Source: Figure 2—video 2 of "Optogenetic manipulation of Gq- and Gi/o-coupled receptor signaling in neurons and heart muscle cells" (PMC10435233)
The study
The authors express animal light-sensitive, G-protein-coupled bistable rhodopsins in zebrafish larvae, in hindbrain reticulospinal V2a neurons (a cell type involved in locomotion) or in heart muscle cells, and test what switching them on with light does.

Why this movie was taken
It is an example trial for SpiRh1, a Gq-coupled jumping spider rhodopsin. One 3-day-old larva, Tg(vsx2:GAL4FF);Tg(UAS-hsp70l:SpiRh1-Flag-P2A-TagCFP, myl7:mCherry);Tg(UAS:RFP), carries it in these V2a neurons. The larva is embedded in agarose with the agarose cut away around the tail. A patterned illuminator lights a 0.30 × 0.34 mm area of the hindbrain with 520 nm light (0.4 mW/mm²) for 1 s. A green circle marks when the light is on. Single greyscale view from an infrared camera under the stage (acquired at 67 frames per second); the fluorescent proteins are not what is shown. The printed clock runs from about −2.0 s to 3.1 s, with zero apparently at light onset. No scale bar.

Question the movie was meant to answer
Does lighting the hindbrain of a larva with SpiRh1 in these neurons change what the tail does, and if so, when and how?

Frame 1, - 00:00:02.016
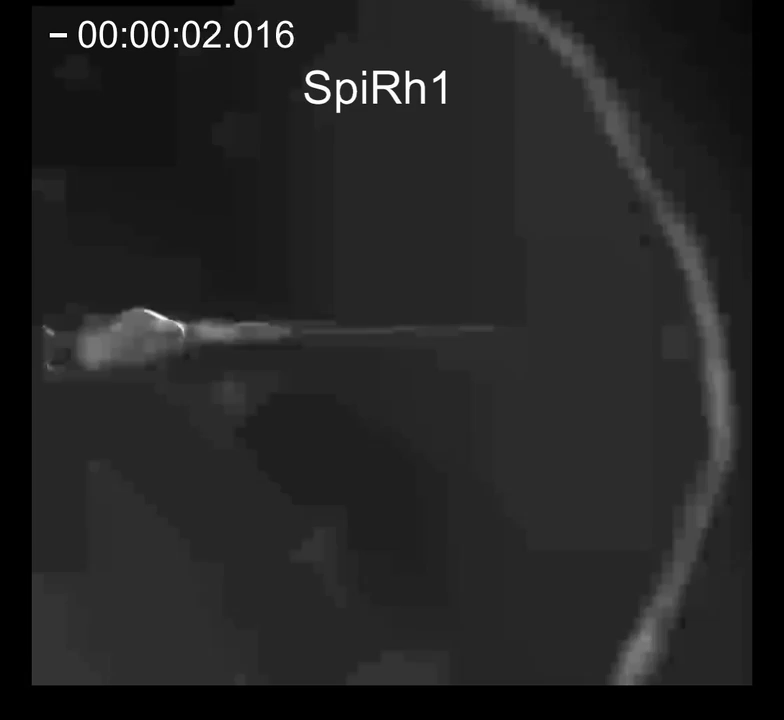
The larva's swimming circuit is about to be driven from the hindbrain. Reticulospinal V2a neurons there are glutamatergic and project down the spinal cord; in other work on larval zebrafish, they excite spinal circuits that make the trunk muscles contract alternately left and right, and activating them is enough to start swimming. This larva's V2a neurons carry SpiRh1, which is not a channel. Light should convert it to an active form that switches on Gq, and Gq typically acts through phospholipase C, IP3-released calcium and diacylglycerol. Whether that cascade excites these neurons enough to move the tail is what the trial asks. Because several enzymatic steps lie between photon and spike, I would expect a slower start than with a channelrhodopsin, and because the pigment is bistable, its activity could outlast the 1 s pulse.

At two seconds before light onset the larva appears to be at rest: the head and yolk-bearing trunk sit in the agarose and the thin tail extends straight behind, with no bend to either side and no light marker. The motor circuit is therefore probably silent, although one frame cannot exclude a pause between movements. Infrared light shows only posture, so the tail is our indirect readout of neuronal activity.

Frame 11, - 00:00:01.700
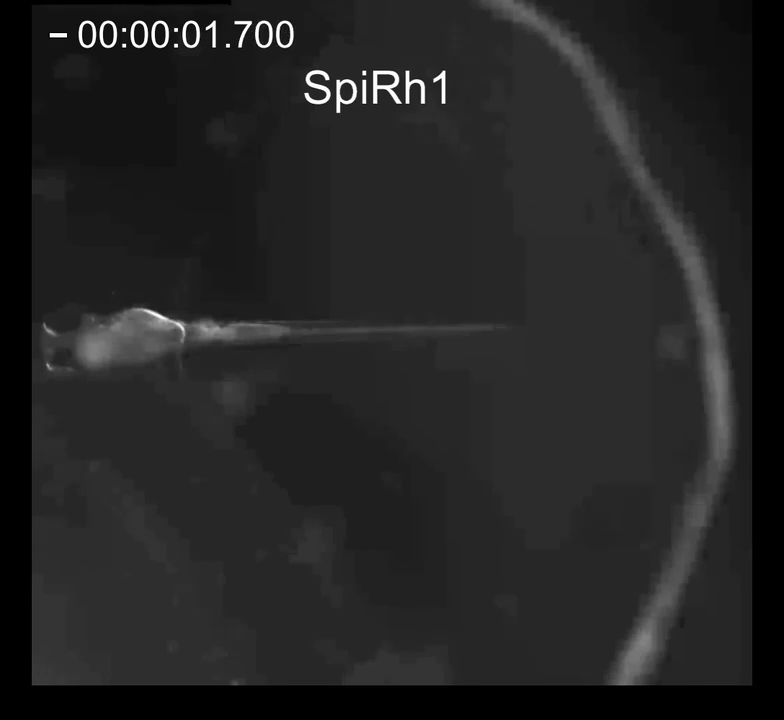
The larva stays at rest, and its swimming circuit gives no sign of activity through this 0.3 s before light. The tail is straight in every frame, with no left or right bend. The slightly longer, clearer tail tip comes from the video image sharpening, not from movement.

Swimming larvae of this age typically beat the tail at tens of cycles per second, so an ongoing bout should have put a bend into at least some of these frames. That strengthens the reading of rest in the earlier note, although a gap between spontaneous bouts can last longer than this. The stillness also suggests that SpiRh1 is not driving these V2a neurons enough to move the tail before the pulse, either through dark activity or under the infrared imaging light, which is far from the 520 nm used to activate it. Weaker, subthreshold Gq signalling would not show here.

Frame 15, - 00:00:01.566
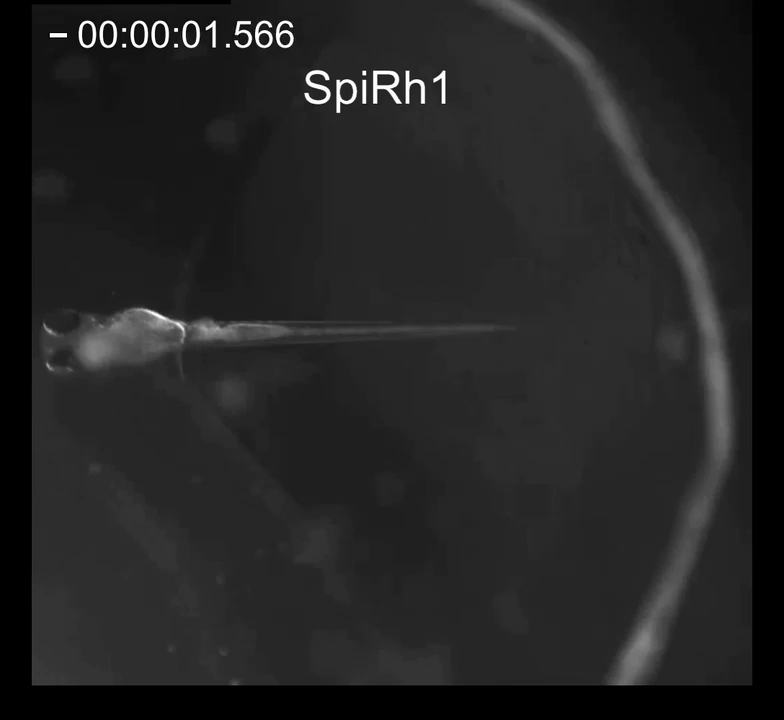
The larva remains at rest, and its swimming circuit still produces no visible output about 1.6 s before the light is due. The tail lies straight along the body axis through these 0.13 s, with no bend starting at its base or tip. The sharper eyes and tail edges at the end come from a refresh of the compressed video. That refresh helps the reading, because heavy compression could have hidden a slight movement, yet the redrawn tail lies where it did before.

Spinal motor neurons are therefore probably not driving alternating trunk contractions, and the hindbrain V2a neurons are probably below the level of activity needed to start a bout. The frames cannot tell silent neurons from weakly active ones. The rest so far, about 0.45 s in all, is a useful baseline but still too short to rule out a spontaneous bout before the pulse.

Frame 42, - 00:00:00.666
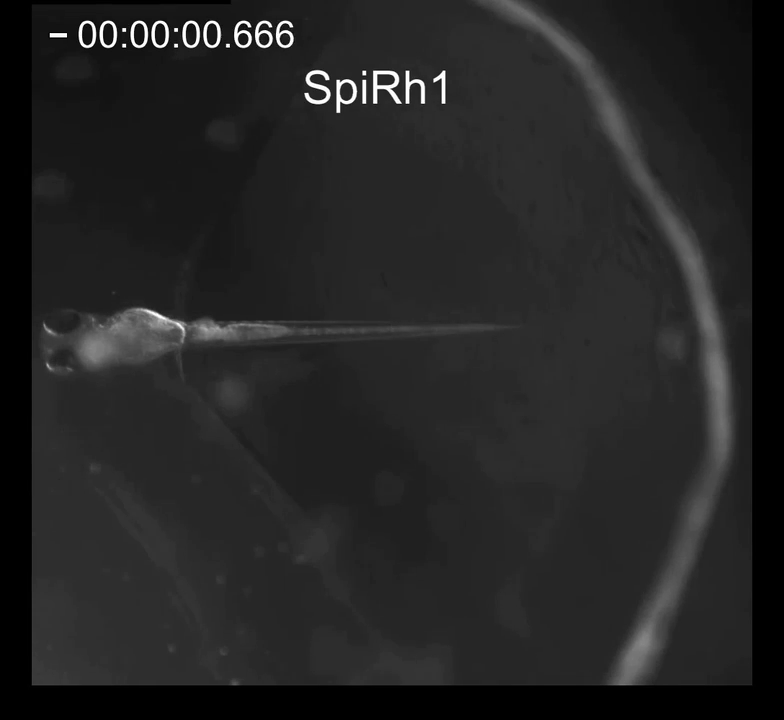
The larva is still at rest 0.67 s before light onset, and its swimming circuit has now shown no visible output for about 1.35 s. Over these 0.9 s the tail keeps one straight line from the yolk extension to the tip, with no bend and no slow drift to one side. The slightly clearer tip and trunk detail come from the video compression settling, as before.

The lack of drift adds something to the earlier notes: it argues against a sustained one-sided contraction as well as against rhythmic swimming, so left and right trunk muscles are probably both relaxed. Larvae of this age often stay still for seconds between spontaneous bouts, so this rest is ordinary and says nothing yet about SpiRh1's effect in light. It does give a steady baseline: a bend starting soon after onset would be easier to attribute to the pulse, although a single trial cannot rule out coincidence.

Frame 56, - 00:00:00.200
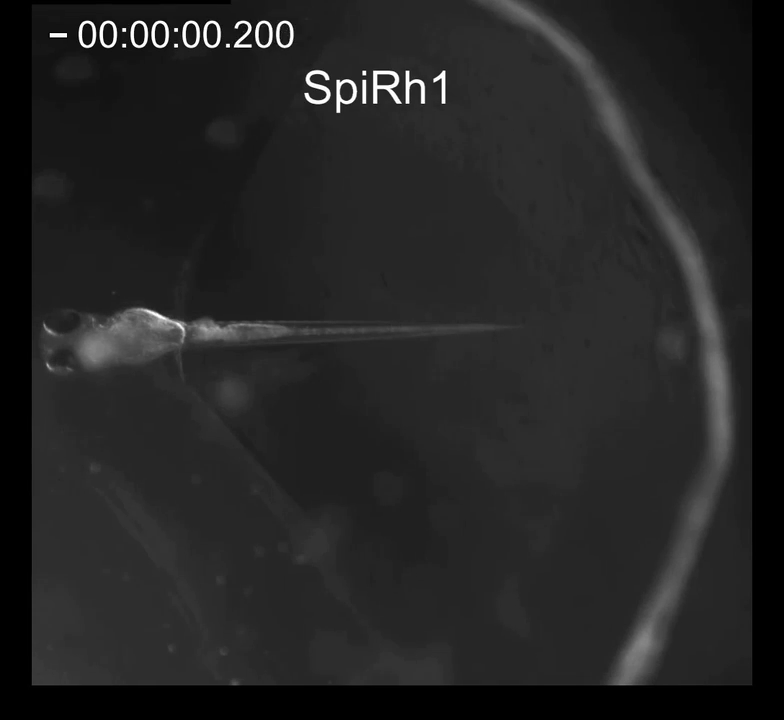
The larva stays at rest to within 0.2 s of light onset, and its swimming circuit still produces no visible output. Over this 0.47 s the tail holds the same straight line from base to tip, and the light marker has not appeared, so the SpiRh1 in its V2a neurons has not yet received the 520 nm pulse.

The quiet baseline now covers about 1.8 s in the frames sampled. It makes an ongoing bout, or one building up as the pulse arrives, unlikely, so the latency of any later movement can be measured from a still tail. It cannot show how close the V2a neurons sit to firing threshold, which probably affects how quickly Gq signalling could recruit the spinal circuit.

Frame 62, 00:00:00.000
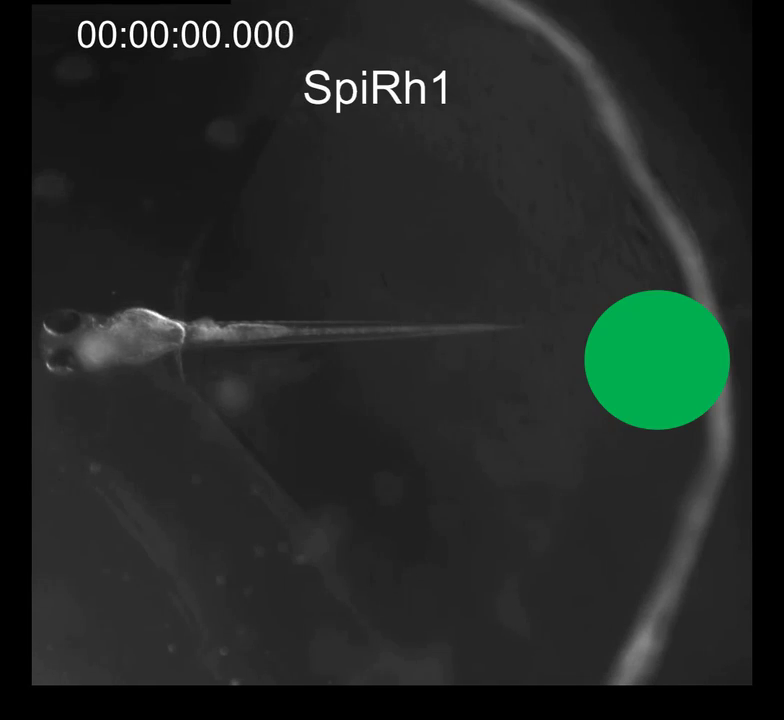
The pulse now begins: SpiRh1 in the hindbrain V2a neurons should be absorbing 520 nm light and converting to its active, Gq-coupling form, while the swimming circuit has not yet responded. The light marker first appears at clock zero, confirming zero as onset. It is drawn beyond the tail tip as a label; the light itself is aimed at the hindbrain. The tail stays straight through the last 0.2 s of darkness and in this first lit frame, so no bout began before the light and the baseline is quiet for 2 s.

Stillness at this instant is expected and is not a negative result. Opsin photoconversion takes milliseconds or less in related rhodopsins, but G-protein activation, phospholipase C and whatever depolarises the neurons must follow before spinal circuits can contract muscle. A bend within the next frame or two would be surprisingly fast for that route and might instead suggest a coincidental bout or a visual response to the light.

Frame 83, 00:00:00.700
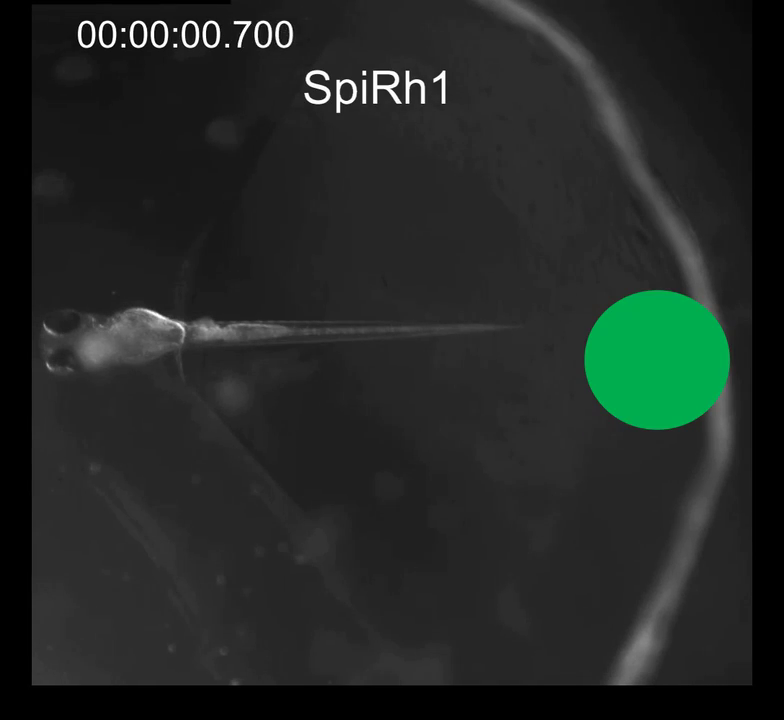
The larva's swimming circuit still gives no visible output 0.7 s into the pulse, although SpiRh1 in the hindbrain V2a neurons should have been absorbing light throughout. The tail keeps its pre-light line from base to tip in every frame sampled, about 0.1 s apart. A very brief twitch could fall between frames, but a bout of several tail beats should have shown.

Any response therefore starts later than 0.7 s. Channelrhodopsins in these neurons can evoke tail movement within tens of milliseconds in other work, so this delay fits the slower start expected of a G-protein cascade. Gq signalling is probably building up through phospholipase C without yet bringing enough V2a neurons to threshold. The stillness cannot separate that from SpiRh1 failing to excite the cells at all. It does argue against a fast visual startle to the light, which would probably have appeared by now.

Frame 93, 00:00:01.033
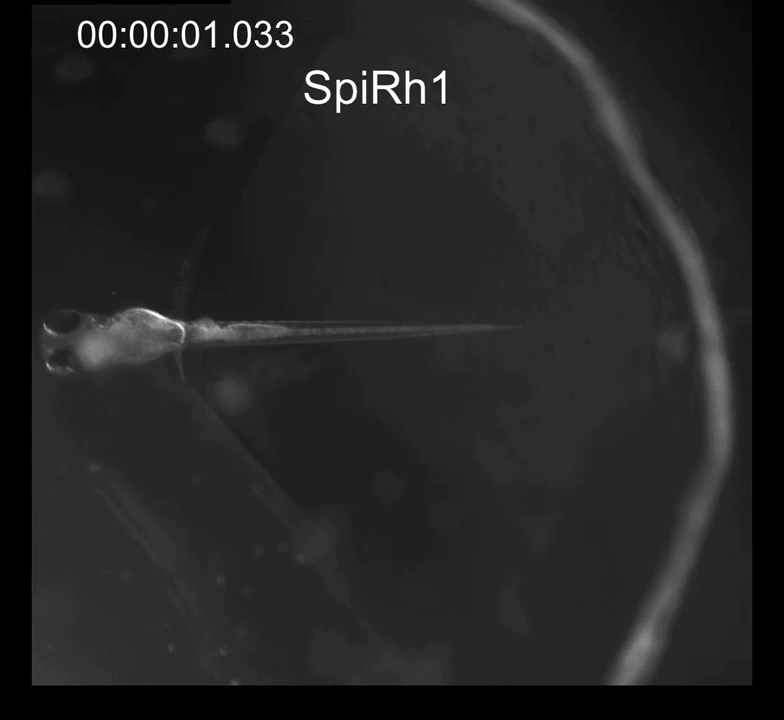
Note 7: The whole 1 s pulse passes without visible output from the larva's swimming circuit. The light marker is still present at 1.000 s and gone by 1.033 s, and the tail keeps its straight resting line up to and just after light-off, so any response must now begin in darkness.

That would be possible with this pigment. Jumping spider rhodopsin holds on to its retinal and forms a thermally stable active state, although a second green photon can return it to the inactive form (PMC6451042). The pulse has therefore probably left a mixture in the V2a neurons, whose active part can keep engaging Gq until it is shut off, for example by phosphorylation and arrestin. Phospholipase C products and calcium could then still be rising toward the level that makes these neurons fire. A later bout would support this slow, outlasting signal, although an off-response to the light change or a spontaneous bout could look similar. Continued stillness would suggest that excitation stayed below threshold in this trial.

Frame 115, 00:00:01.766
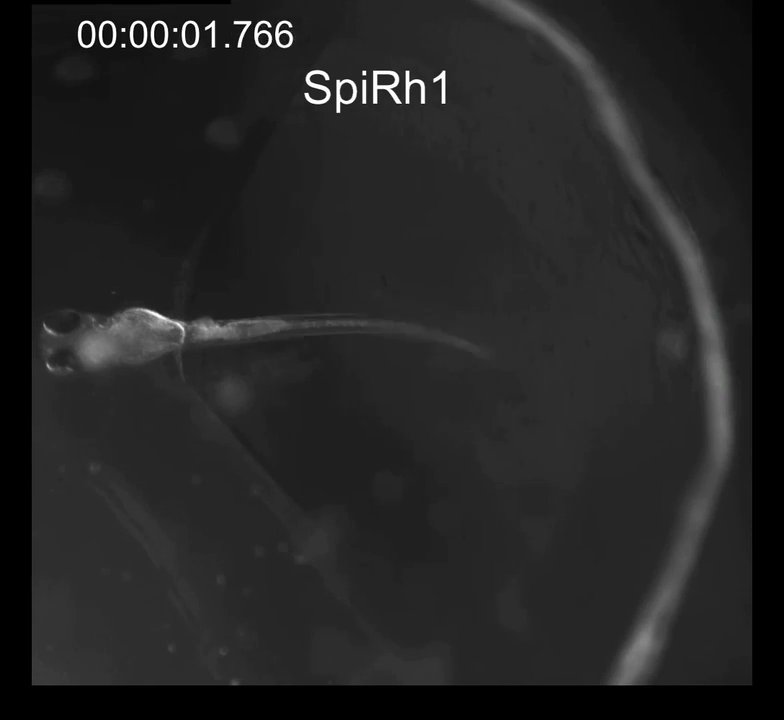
The larva's swimming circuit now produces its first visible output, about 0.75 s after the light went off. The tail holds its resting line through 1.733 s; one frame later, at 1.766 s, the part from the rear of the yolk extension to the middle of the tail bows slightly to one side while the far half sweeps to the other, with a blurred, moving tip. These opposed curves suggest that muscle on the two sides is contracting at different levels along the body, as in a swimming wave passing tailward, though drag of the water on the far tail could add to the S-shape. One bent posture cannot yet show rhythmic beating.

The latency from light onset is therefore 1.73 to 1.77 s. The abrupt start after long stillness fits Gq signalling building up in the V2a neurons until enough of them fire to recruit the spinal circuit, with active SpiRh1 or its downstream messengers outlasting the pulse. In a companion recording from another larva with SpiRh1, calcium signal in these neurons also stays flat for about 1.8 s of light before it rises, although there the light was blue and continuous. This favours slow build-up over failed excitation, but a spontaneous bout remains possible in one trial; an off-response seems less likely at this delay.

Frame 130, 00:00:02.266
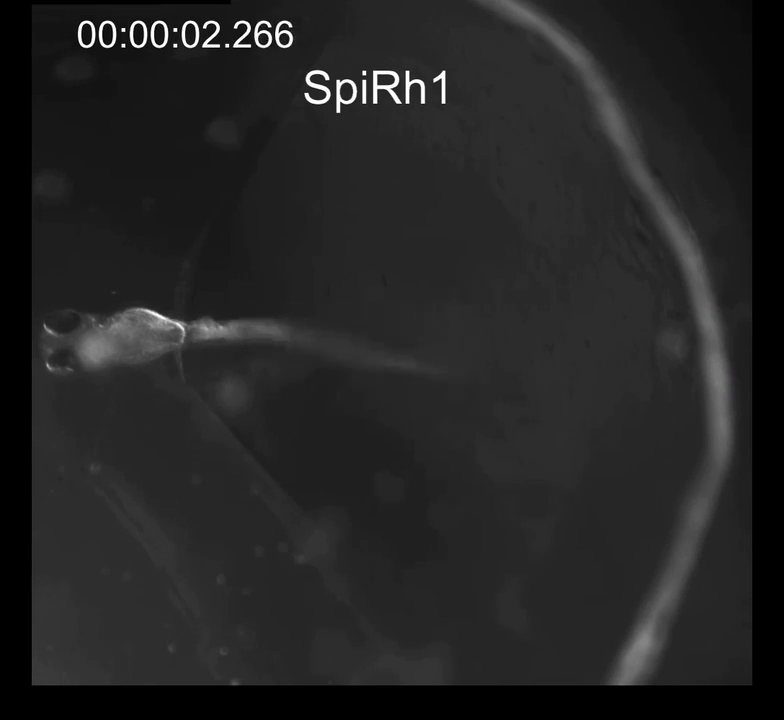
The larva is now swimming: spinal circuits drive left and right trunk muscle in alternation, and the bout lasts at least 0.5 s in darkness. The far tail curls more strongly to its first side at 1.833 s, lies on the opposite side at 1.933 and 2.033 s, curls sharply back at 2.100 s, and the whole free tail leans to that first side at 2.266 s. The S-shaped postures at 1.933 and 2.100 s support the bending wave inferred earlier, and rule out a single one-sided twitch. The tail near the end of the yolk extension moved from the first frame of the bout, but it swings two to three times as far by 2.100 s, so drive to the more rostral muscle has probably grown.

The beat rate cannot be read, because several beats could fall between these samples and motion blurs the tail. Continued swimming fits sustained V2a firing under lingering Gq signalling, but spinal rhythm circuits could also carry a bout once triggered, and a spontaneous bout could look the same.

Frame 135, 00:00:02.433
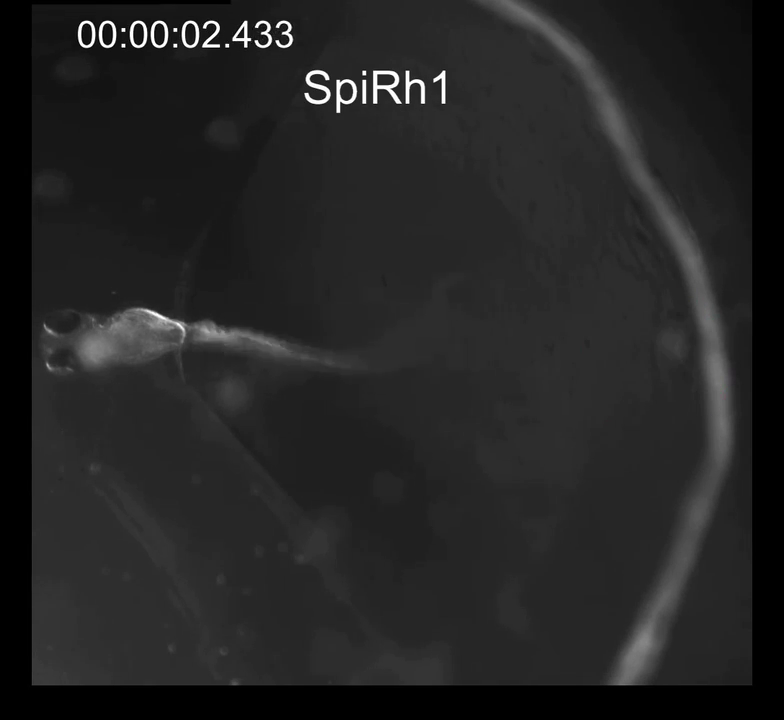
The larva keeps swimming, and its spinal circuits now drive strong bends to both sides without visible fading, 1.4 s after light-off. The far tail curls hard to its first side at 2.300 s, then lies on the opposite side at 2.366 and 2.400 s. By 2.433 s the tail just behind the yolk bows one way while the tip hooks the other, so muscle near the agarose edge is working along with the far tail. This near part had until now swung mostly to one side; here it makes its first large swing to the other, which supports the growing rostral drive suggested earlier.

The side seems to switch only about every 0.1 s, but heavy blur of the far tail shows fast motion within single frames, so this slow rhythm is probably a sampling effect.

The bout has lasted at least 0.67 s. Spontaneous swimming at about three days is described as infrequent episodes of about a second (PMC8492062) or several seconds (PMC7029186), so this duration does not favour SpiRh1 over a spontaneous bout. Continued V2a drive from lingering Gq signalling, spontaneous swimming and struggling against the agarose all remain possible.

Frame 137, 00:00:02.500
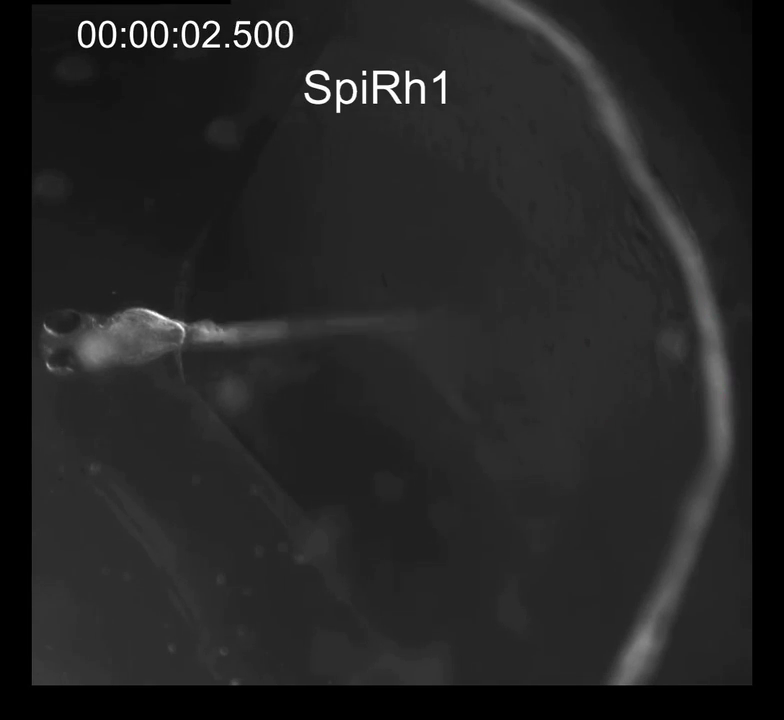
The larva keeps swimming 1.5 s after light-off, and its spinal circuits reverse the bend of the whole free tail within 67 ms. At 2.433 s the tail behind the yolk bows to one side and the tip hooks to the other. By 2.500 s the near half leans the opposite way and the faint, blurred far tail sweeps back across, roughly the mirror image. Muscle on both sides is therefore still taking turns, with a lag along the body.

At 2.466 s the bow appears closer to the yolk than before, although a swimming wave should move tailward. The frames have probably caught a later beat, which supports the undersampling suspected earlier, though blur and compression make the far tail's position uncertain.

The bout now lasts at least 0.73 s without clear weakening. That remains compatible with V2a neurons still being excited by lingering Gq signalling, but this interval does not separate it from a long spontaneous bout or struggle.

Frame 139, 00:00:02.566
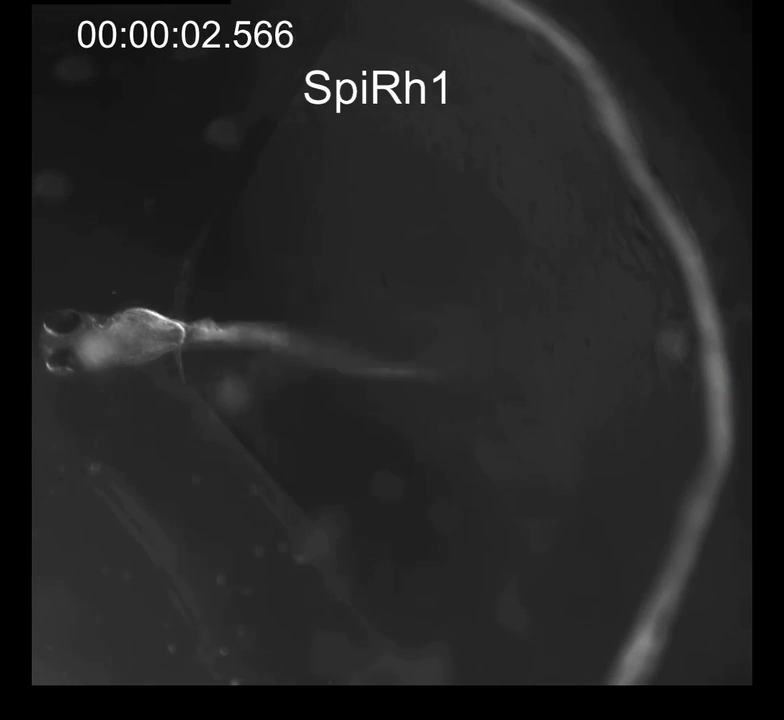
The larva's spinal circuits keep alternating left and right, about 1.55 s after light-off, so the bout has now lasted at least 0.8 s. At 2.500 s the near tail leans to one side while the faint far tail crosses to the other. At 2.533 s the near part is almost straight and the far half bends to that other side. By 2.566 s the near tail has joined it, while the tip curves back toward the body axis. Muscle along the tail is still contracting out of phase, though with 33 ms between frames the wave cannot be followed within one beat.

The light patch probably covered V2a neurons on both sides of the hindbrain, yet the tail alternates. In other work, crossed inhibition in the spinal cord silences one side while the other fires, so it could turn lasting Gq-driven excitation into rhythm. The far tail bends less than in the strongest earlier curls, but these few postures cannot show whether drive is fading.

